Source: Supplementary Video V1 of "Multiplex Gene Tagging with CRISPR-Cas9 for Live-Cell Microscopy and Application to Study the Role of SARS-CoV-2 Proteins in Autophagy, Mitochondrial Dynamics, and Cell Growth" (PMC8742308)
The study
The authors build donor plasmids for CRISPR-Cas9 tagging of up to three endogenous proteins in one human cell line, so that live cells can be filmed without staining or fixation, and test the resulting lines.

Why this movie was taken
To try a triple-tagged HEK293T line in time-lapse confocal imaging with a drug. Red: histone H3.3-mRuby3 (nucleus). Green: β-tubulin-mClover3 (microtubules). Blue: ATP5B-mTagBFP2 (mitochondria). Left panel: control. Right panel: staurosporine, 0.5 µM. Cells were kept at 37°C and 5% CO2. Images were taken every 10 min for 13 h; the drug was added 50 min after imaging began. The printed counter runs from 0 to 78 without a unit; it probably counts 10-min intervals, which would put drug addition near 5. No scale bar is visible in the frames seen, and the objective used for this movie is not stated.

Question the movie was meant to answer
How do the nuclei, microtubules, mitochondria and overall form of the cells compare over time with and without staurosporine?

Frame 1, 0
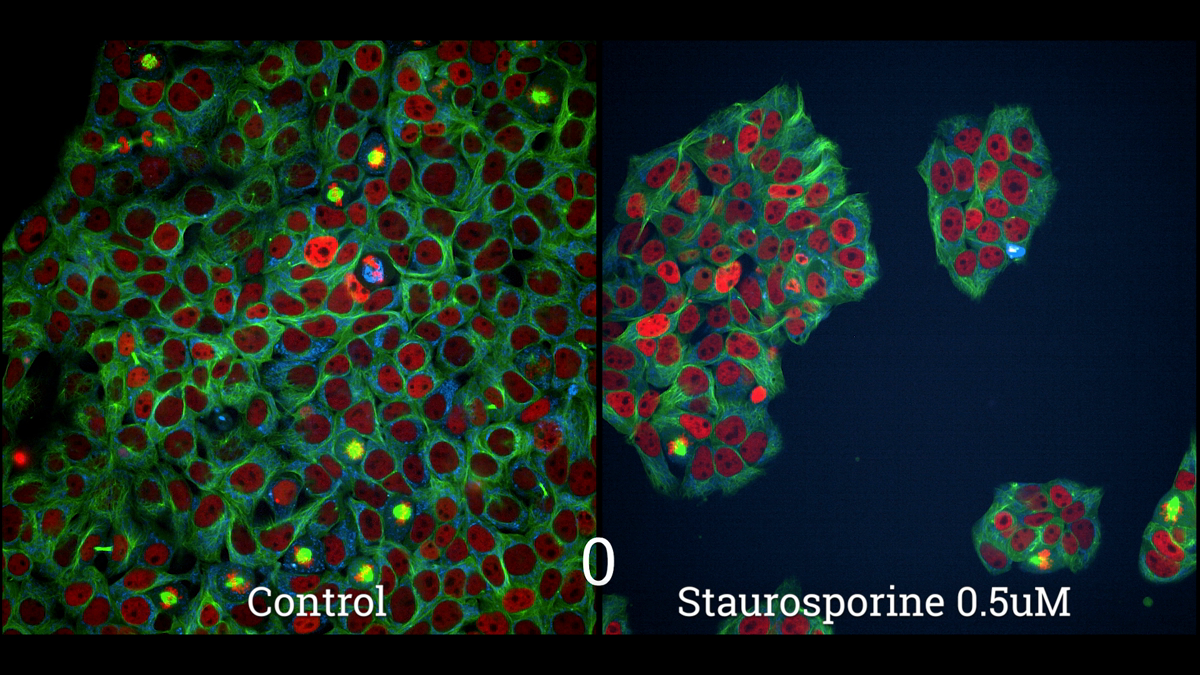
These HEK293T cells carry tags on three working parts of each cell: histone H3.3 in chromatin, β-tubulin in microtubules, and ATP5B, a subunit of the ATP synthase in the mitochondrial inner membrane. Microtubules hold organelles in place and carry traffic in interphase, then are rebuilt into a spindle to separate chromosomes. Staurosporine inhibits many kinases. In other cells it disrupts actomyosin and adhesion, blocks cell-cycle progression and can trigger mitochondrial apoptosis, so shape, division and survival are all being tested.

The drug has not yet been added, so both panels show untreated cells. Most are in interphase, with flat oval nuclei, H3.3-free nucleoli and microtubule arrays filling the cytoplasm, among which the mitochondria lie. The control sheet is cycling actively: rounded cells carry dense tubulin spindles against condensed chromatin, and short, bright tubulin bars between neighbours are probably midbodies left by cytokinesis. The islands awaiting drug also contain a few spindles, and their border cells spread onto free substrate with thick microtubule bundles. A few compact, H3.3-bright bodies are probably dying cells, a baseline to subtract later.

The control is nearly confluent while the other field is sparse, so differences in spreading or mitotic counts cannot be credited to the drug without comparing each field with its own start.

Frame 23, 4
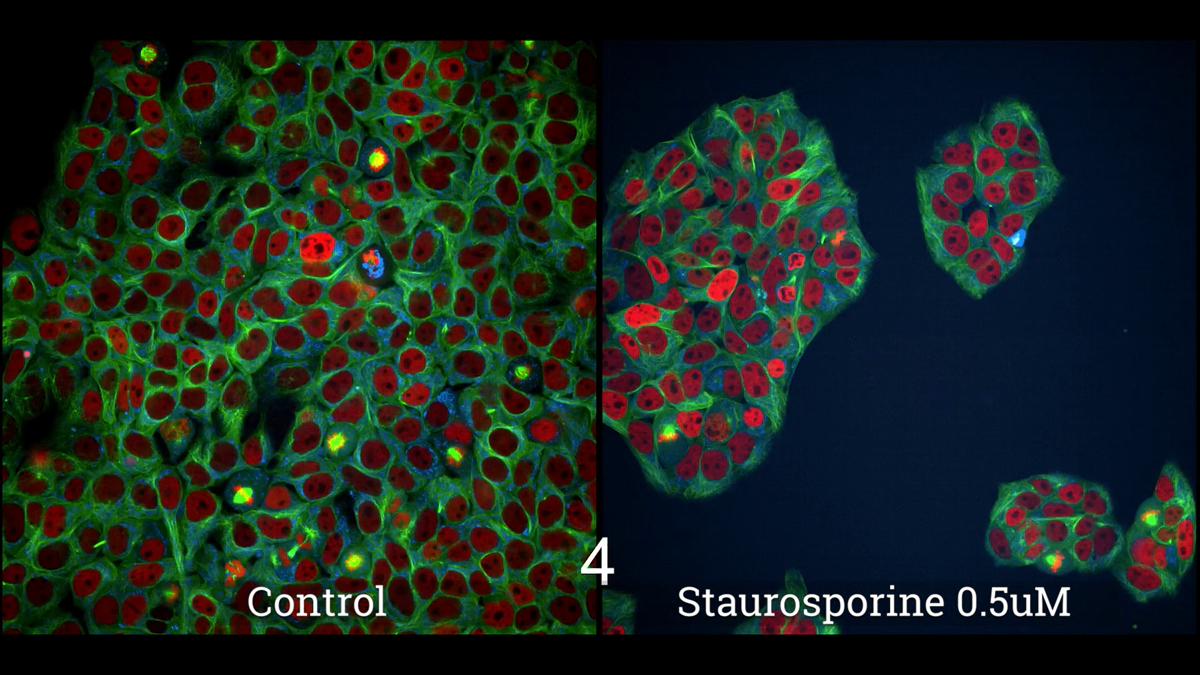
Both fields are still drug-free, and control cells are carrying mitosis through to completion. One cell goes from mottled, condensing H3.3 chromatin at clock 2 to a compact bipolar spindle at clock 3, about 10 min if the counter marks frames; mitochondria are scattered around that spindle. Three metaphase cells enter anaphase, two at clock 2 and one at clock 3. One step later each has separated chromatin masses, with tubulin between them in the latest one. Such a fast switch is what APC/C-driven loss of cohesin and cyclin B would produce. Other cells hold a spindle throughout, probably still satisfying the attachment checkpoint, so mitotic timing varies before any drug.

In the sparse field, border cells keep moving: the large island's indented edge fills and smooths, and two small islands meet. This implies working protrusion and adhesion. Its few spindles persist without a clear anaphase, so a later stall there could not automatically be blamed on staurosporine.

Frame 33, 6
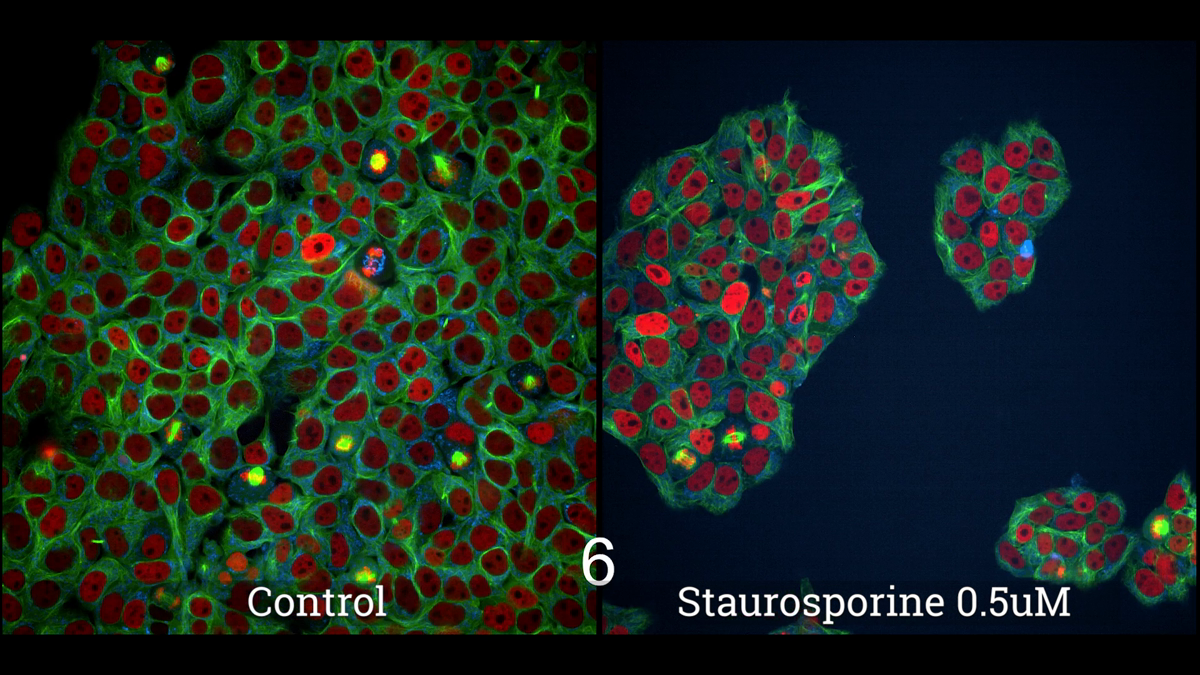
The first likely staurosporine response appears at the island borders. Through clock 5 they are still broad and mostly smooth, but by clock 6 they are scalloped and frayed, with microtubules ending in feathery tufts and the small island more lobed. Staurosporine inhibits kinases that sustain myosin contraction and adhesion, so the lamellae are probably losing actomyosin tension and pulling in around microtubules that remain assembled. Interphase nuclei look intact, with no wave of apoptosis. The whole field also jumps between clocks 5 and 6, as expected from handling at drug addition, so some of the change could be mechanical or focal.

Mitosis was running here before the drug acted, which corrects my earlier caution: at clock 5 a cell in the lower island has separated chromatin masses with tubulin between them, and another near the large island's edge probably does too. A mottled nucleus at clock 4 has become a spindle by clock 5, which persists at 6. Control cells also form new spindles, without comparable fraying.

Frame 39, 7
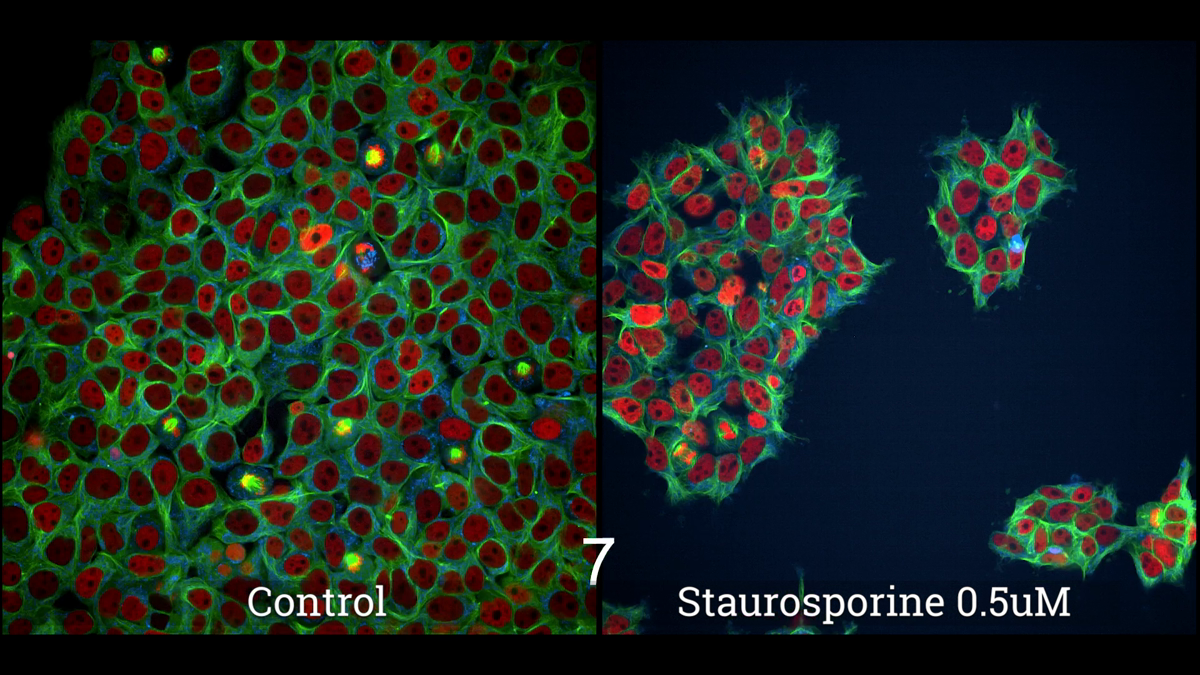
Staurosporine is now clearly remodelling the treated cells. The borders that were fraying at clock 6 have drawn into spikes, gaps have opened between cells inside the large island, and the two touching islands are joined by only a narrow neck. Microtubules remain assembled but lie in thicker bundles, probably gathered as the cytoplasm retracts around them after actomyosin tension and adhesion fail. Further worsening, with no match in the control, makes the handling explanation from clock 6 less likely.

The mitotic cells respond too: spindles in the lower part of the large island and in the corner island lose much of their dense tubulin while chromatin stays condensed. In one of them the chromatin has parted into two bands that remain joined, so it may have started anaphase without completing it. Control spindles stay bright. Inhibition of CDK1 or Aurora kinases could cause this, although a focus shift could contribute. Most interphase nuclei keep their outline and nucleoli; one H3.3-bright nucleus beside a gap has become smaller and mottled, but there is still no widespread apoptosis.

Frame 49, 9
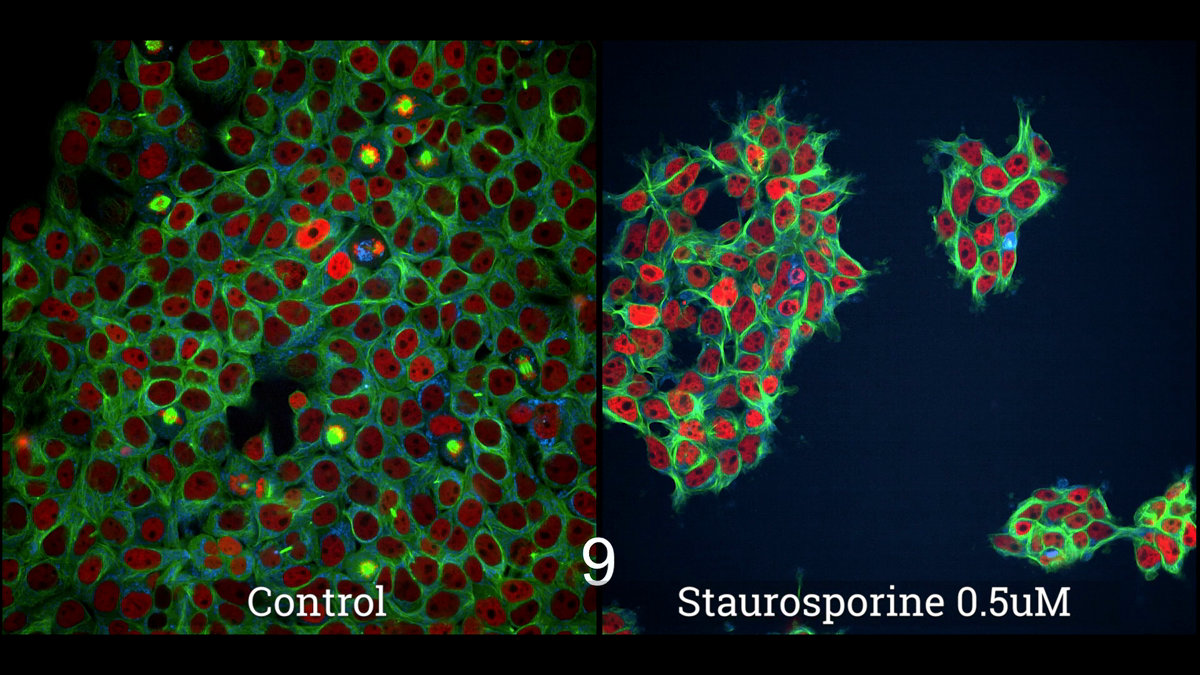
Staurosporine-treated cells now seem to be leaving mitosis without a normal division. In the lower part of the large island, the condensed chromatin and spindle tubulin of clock 7 give way by clock 8 to rounder nuclei circled by microtubules. The cell whose chromatin had parted into two joined bands closes them into a single round nucleus with a paler centre, as if anaphase was abandoned. The corner island's mitotic cell instead spreads its chromatin bar into two lobes by 8 and two small bodies by 9, so a late or abnormal segregation there remains possible. No convincing spindle remains. In other human cells, adding a CDK1 inhibitor to mitotic cells triggers mitotic exit [PMC4852720], so chromatin relaxing along with spindle loss favours CDK1 inhibition over the focus shift I allowed at clock 7. In the control, one metaphase cell shows anaphase by clock 9, and another has separated chromatin with tubulin between.

Retraction continues: gaps widen, lamellae thin into arms, and the area the treated cells cover is about 12% below its value before the drug. Microtubules condense into brighter cables around nuclei, probably gathered into less cytoplasm rather than newly polymerised. A gap also widens in the control, but only locally. Most treated nuclei stay whole, so shape change still precedes any widespread death.

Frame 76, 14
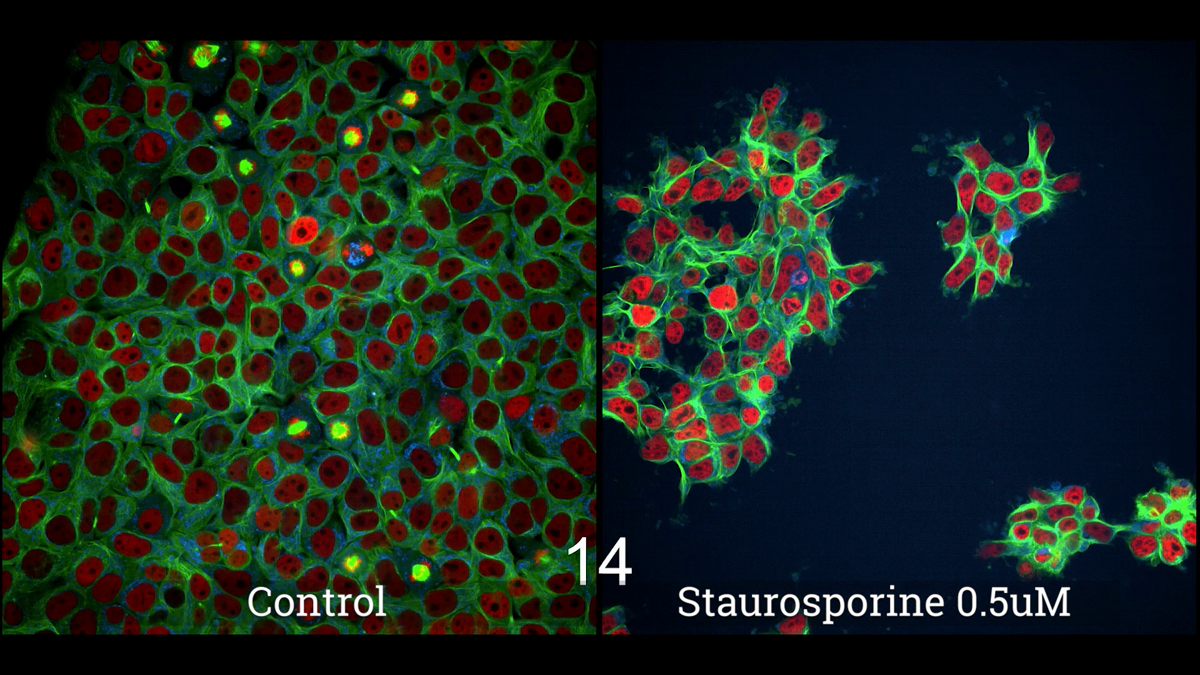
Control cells pass through mitosis on a steady schedule, while staurosporine-treated cells neither enter it nor hold their shape. In at least four control cells, metaphase spindles go to anaphase at clocks 11–12, and within one or two steps are reduced to a thin tubulin bar, probably a midbody, between re-forming nuclei. Two others assemble spindles at clocks 10 and 11 and still hold them at 14, so attachment is slower than segregation. Control neighbours also spread into and close the gap that had widened by clock 9.

I see no new convincing spindle among treated cells. This fits blocked mitotic entry, probably through CDK1 inhibition, although there are fewer cells here to score.

Their gaps keep merging, turning the islands into networks of arms. Several nuclei now lie at the outer tips with tubulin cables trailing inward, and faint fragments outside the border may be cytoplasm left behind by retraction. Nucleoli and nuclear outlines mostly persist, so the collapse remains cytoplasmic, without widespread nuclear fragmentation.

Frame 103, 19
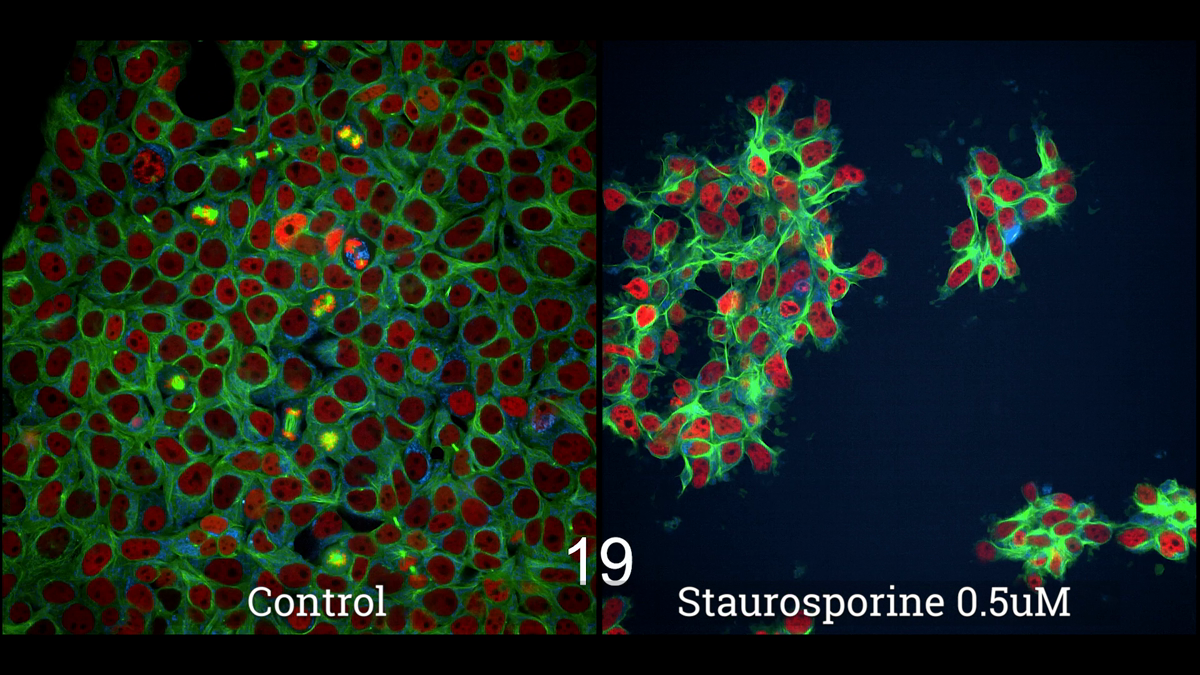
Control cells show how variable mitotic waiting is beside a rapid exit. Two metaphase cells segregate chromatin at clock 15 and keep only a tubulin bar, probably a midbody, by 16. Of two neighbouring cells holding spindles at 14, one reaches anaphase only at 19. The other has kept a star-shaped tubulin array ringed by chromatin since clock 0, over 3 h, so its attachment checkpoint is probably unsatisfied. A third cell, also in mitosis since the start, pulls its chromatin into two masses at 19. Entry continues: a nucleus with mottled, condensing H3.3 at 18 carries a spindle at 19. A rounded cell with clumped chromatin among its mitochondria, unchanged since clock 0, shows dense tubulin inside that chromatin at 18, so a long mitotic arrest is as likely as death.

Treated cells still form no convincing spindle, as expected if CDK1 remains inhibited. Retraction continues more slowly than at clocks 6–9: gaps in the large island enlarge, its upper cells draw into tubulin-rich arms, and the smaller islands tighten. The surviving cables argue against wholesale microtubule loss. One H3.3-bright nucleus shrinks, perhaps condensing, but most keep nucleoli and smooth outlines.

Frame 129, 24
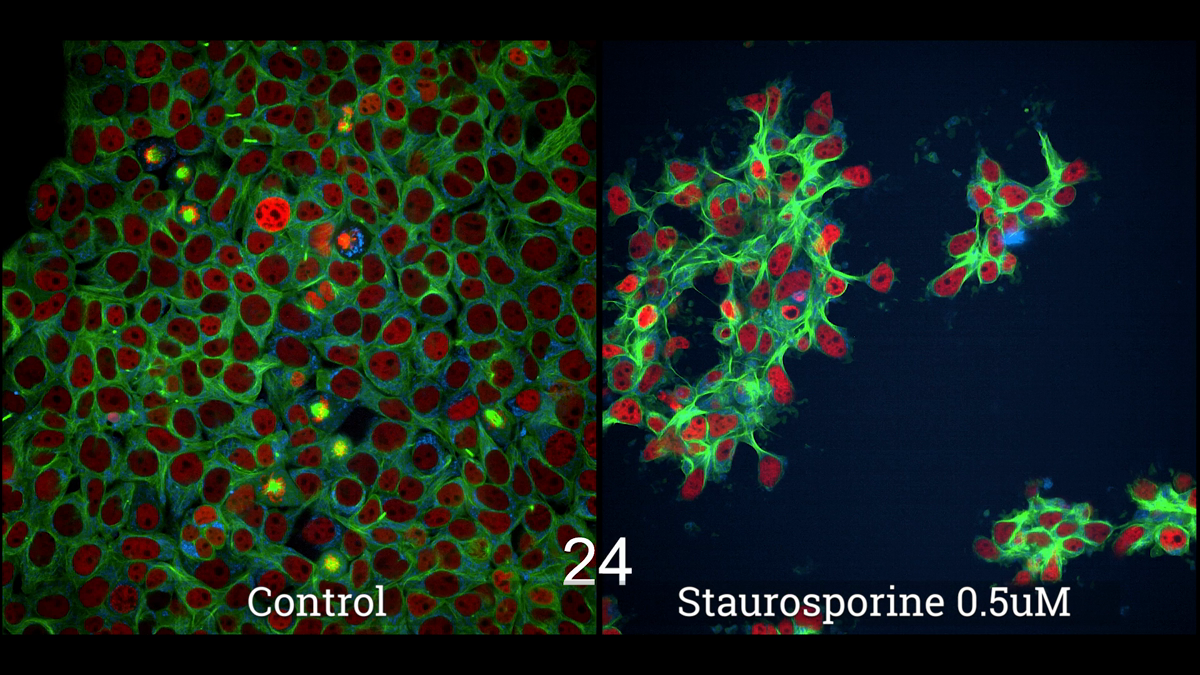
Control cells keep dividing, but their wait in mitosis varies widely. The cell with mottled, condensing H3.3 chromatin near the sheet's edge has a spindle by clock 20 and holds it through 24. Another spindle assembled by 20 gives way to separated chromatin masses at 23 and re-forming daughter nuclei at 24. The star-shaped spindle has now lasted since clock 0, about 4 h if steps are 10 min, so its checkpoint may remain unsatisfied; a second one lower in the sheet has lasted as long. The cell that split its chromatin at 19 does not finish: the two masses stay joined by a chromatin strand at 20–21, and neither clearly re-forms a nucleus by 24. The rounded cell with mitochondria around clumped chromatin does not recover.

Treated cells again make no convincing spindle, consistent with continued inhibition of mitotic kinases, though few cells limit the comparison. Retraction slowly pulls the large island further apart: its central gaps merge and widen, leaving nuclei at the ends of tubulin-rich arms. Most nuclei in view remain unfragmented, so about 3 h after the drug, loss of tension and adhesion still outpaces any widespread apoptosis.

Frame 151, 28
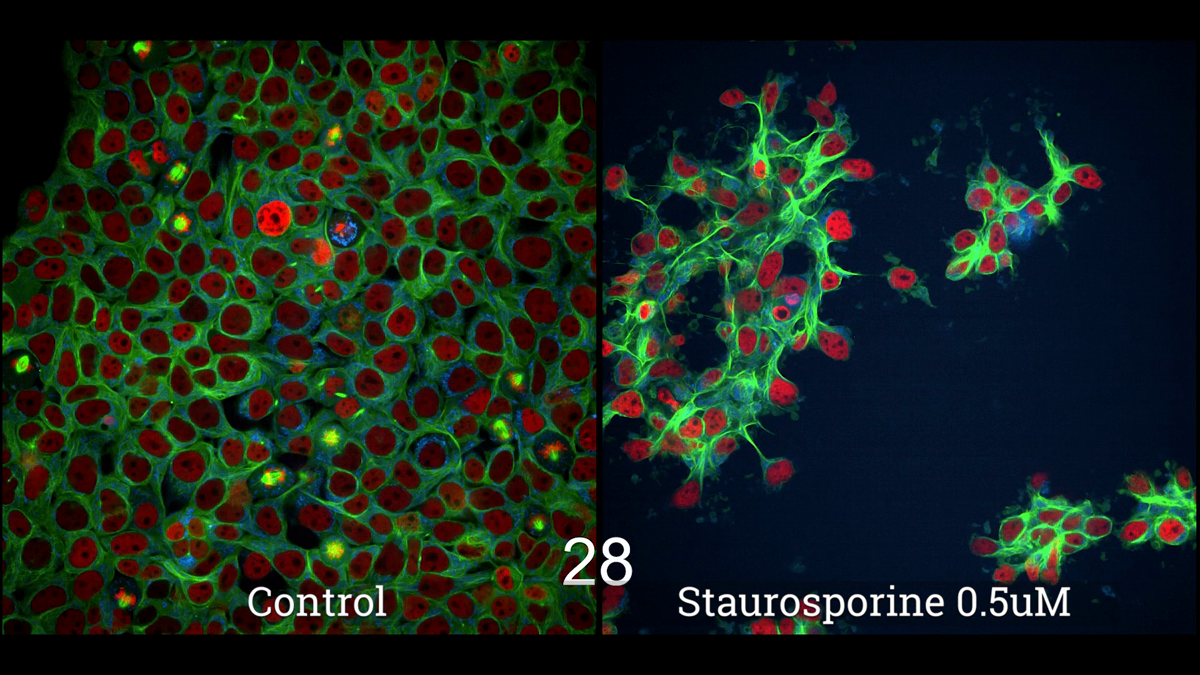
Loss of adhesion is now separating individual staurosporine-treated cells from their neighbours. A cell at the large island's free edge, still tethered by an arm at clock 24, moves outward as that arm thins through 27; by 28 the link looks broken. At the same time the upper small island pulls in its nearest end, whose frayed tip at 27 reached toward this cell, and by 28 a tubulin-containing tuft lies free between them. The tuft is probably cytoplasm left behind by one of the two retracting cells. One H3.3-bright border nucleus becomes rounder and lumpier, possibly early condensation, but most nuclei in view remain whole nearly 4 h after the drug, with no convincing new spindle.

A control cell runs the opposite programme: its spindle at 25 gives separated chromatin at 26, re-forming nuclei at 27, and only short tubulin bars, probably midbody remnants, at 28. The edge cell waiting since 20 segregates its chromatin by 25–26, so its delay was reversible. The cell whose chromatin split at 19 goes the other way, gathering it around one tubulin array again by 26–28; it had probably not left mitosis, and its chromatids may have parted under a checkpoint that stayed on. The rounded, mitochondria-rich cell shows less chromatin in this plane.

